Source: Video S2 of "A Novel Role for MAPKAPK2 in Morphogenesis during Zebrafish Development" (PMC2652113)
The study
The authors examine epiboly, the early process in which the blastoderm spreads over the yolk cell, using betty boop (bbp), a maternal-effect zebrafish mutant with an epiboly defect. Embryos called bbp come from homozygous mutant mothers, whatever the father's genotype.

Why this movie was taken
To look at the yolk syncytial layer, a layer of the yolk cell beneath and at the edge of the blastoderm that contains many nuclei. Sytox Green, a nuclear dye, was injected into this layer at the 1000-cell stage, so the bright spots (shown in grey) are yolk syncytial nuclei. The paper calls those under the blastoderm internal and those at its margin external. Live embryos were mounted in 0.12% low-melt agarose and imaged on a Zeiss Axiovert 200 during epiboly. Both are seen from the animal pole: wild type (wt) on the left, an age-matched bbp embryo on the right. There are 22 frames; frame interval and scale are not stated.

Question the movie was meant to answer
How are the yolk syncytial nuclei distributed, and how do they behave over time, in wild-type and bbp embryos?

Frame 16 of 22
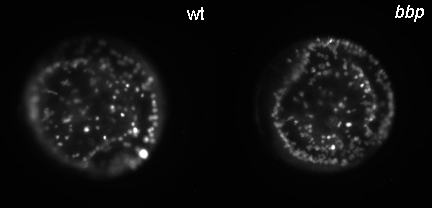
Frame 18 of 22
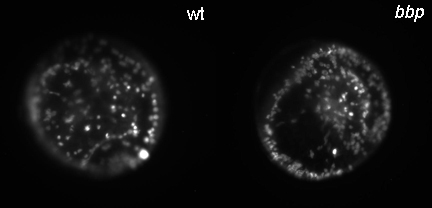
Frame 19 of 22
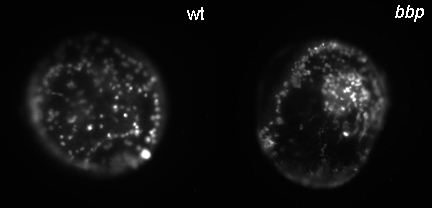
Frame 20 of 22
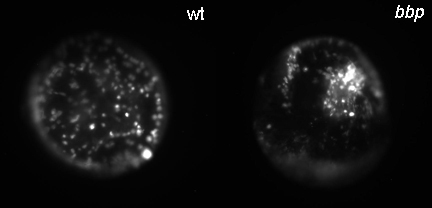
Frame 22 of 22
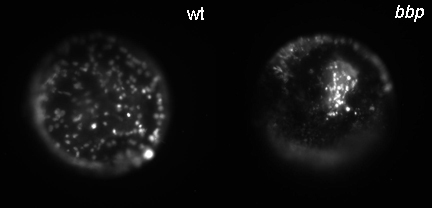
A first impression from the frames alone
Internal nuclei retract together as a patch with a sharp edge, as if a cortical sheet detached and recoiled. Seen: between frames 17 and 18 most nuclei leave one large area and gather on the far side. The patch has a fairly abrupt border, it shrinks further in frames 19 and 20, and few nuclei are left scattered in the gap. Inference: nuclei carried by freely flowing yolk should smear over a range of distances. A bounded patch fits better with nuclei embedded in a cohesive, tensed cytoplasmic layer that lost its hold on one side. The notes favoured bulk shear, and the two models make different predictions. Shrinkage of the whole blastoderm cap with its underlying YSL is a third possibility.

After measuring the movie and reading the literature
Mutant yolk nuclei gather into one clump
In both bbp mutant embryos filmed with labelled yolk nuclei, the nuclei under the cell cap left one side and gathered in a dense clump just before the yolk burst, as the authors reported; what moves them cannot be told from these movies.

What cannot be tested comes first. Only nuclei are labelled, so whether a cortical sheet detached, was under tension, or recoiled is unknown, and the two bbp embryos with labelled nuclei are the whole sample.

What is seen is a real and strong one-sided withdrawal. Until frame 17 the internal nuclei are spread under the blastoderm, as in wild type. Then the lower-left share of interior signal falls from 0.44 to 0.26 to 0.16 in two frames, and half the signal comes to occupy 0.13 of the disc instead of 0.36 by frame 20. The wild-type embryo does not change. Total interior signal is conserved, so the nuclei moved rather than leaving focus. The side-view movie S3 repeats it: the left third empties (0.30, 0.22, 0.13), the middle fills (0.35, 0.42, 0.47), and the right third rises last (0.35, 0.41, 0.68). So withdrawal occurs in 2 of 2 bbp embryos and 0 of 2 wild type.

The abrupt border is weaker. In frame 18 it exists only on the vacated side, and far-side nuclei are still spread. Its width is 9-21 px at the median, and the measure gives 4 px in frame 17, where there is no patch, so it does not test sharpness. I first thought nuclei ahead of the front were nearly still. A direct test was mixed: 16 tracked far-side nuclei differ from the nearby ring by a median 6.7 px, although only 1.8 px lies along the sweep, and one far-side nucleus in S3 moved towards the front.

For mechanism, cap shrinkage is unlikely, since the marginal ring on the vacated side moves outward in frames 17-18. A cohesive layer is favoured modestly by the order of emptying, the clump and the thin strands left behind. Yolk flow stays a serious rival, because the yolk bulges on the vacated side. If the layer is cohesive, active contraction fits at least as well as passive recoil: the collapse takes two to three frames, about 5 minutes each if S3 matches Fig. 3 as it appears to, and the paper proposes excess actin contraction and shows raised calcium.

The event is already published. The text says that internal nuclei withdrew from the site of a strong shimmy and collapsed into a small area while external nuclei stayed, and Fig. 3 S-V shows it; Fig. 2 shows only brightfield constriction. No related paper read adds the same collapse. What remains is the order of emptying, the strands, and an untested mechanical idea.

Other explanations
1. Active actomyosin contraction of the internal YSL (about 30%, inside the cohesive-layer account). For: source paper's raised calcium and proposed excess actin contraction; minutes timescale. Against: no actin or calcium image of this layer during collapse.
2. Bulk yolk flow or shear (about 35%). For: S3 frame 15 and S2 frame 19 bulge on the vacated side; graded and mixed displacements; the weak sharpness result. Against: strands, bounded clump, and S3 collapse well under way in frames 13-14, before the bulge seen in 15.
3. Whole cap shrinking (about 10%). Against: vacated-side ring moves outward in 17-18 (S2); in S3 the dome outline and marginal row persist around the emptied part.
4. Focus, tilt or leakage as the main cause (about 5%). Against: signal conserved, also seen in side view, sharp ring nuclei beside the gap in frame 18. From frame 19 rotation and bulging confound positions; frame 20 has 90 saturated pixels.

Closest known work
PMC2652113 (opened, source) is the nearest: same collapse, same movies. Left as new: only the left-to-right order of emptying and filling, the strands, and the mechanical reading. 
PMC4632309 (passages): nrz knockdown, YSL calcium release and premature ring contraction that squeezes the embryo; no internal nuclei in passages. 
PMC8585776 (passages): rab5ab yolk morphants burst after 50% epiboly, deep cells detach from YSL; no YSN collapse in passages. 
PMC12912265 (passages): laser cuts of external YSL recoil; not the internal YSL. 
PMC2783034 (passages): aplnra morphants, Sytox-labelled YSN move ahead of the margin; uncoupling, not collapse. 
PMC10645513 (abstract only): cortical contraction drives flows carrying nuclei in Drosophila.

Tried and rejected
Border-width measures: the first edge index fell at collapse, automatic widths were 11-31 px and unreliable, and the nine-ray width failed its frame 17 control. None supports a sharp edge by number. My first wording, that nuclei ahead barely move, was withdrawn after a check. Optical flow (residual 0.54-0.72 after frame 17) and template tracking of swept nuclei were unreliable. Spot counts undercount the merged patch. The S5 frames sampled did not show the collapse. Paper figures were not on disk, so S3 frames were matched to Fig. 3 by eye.

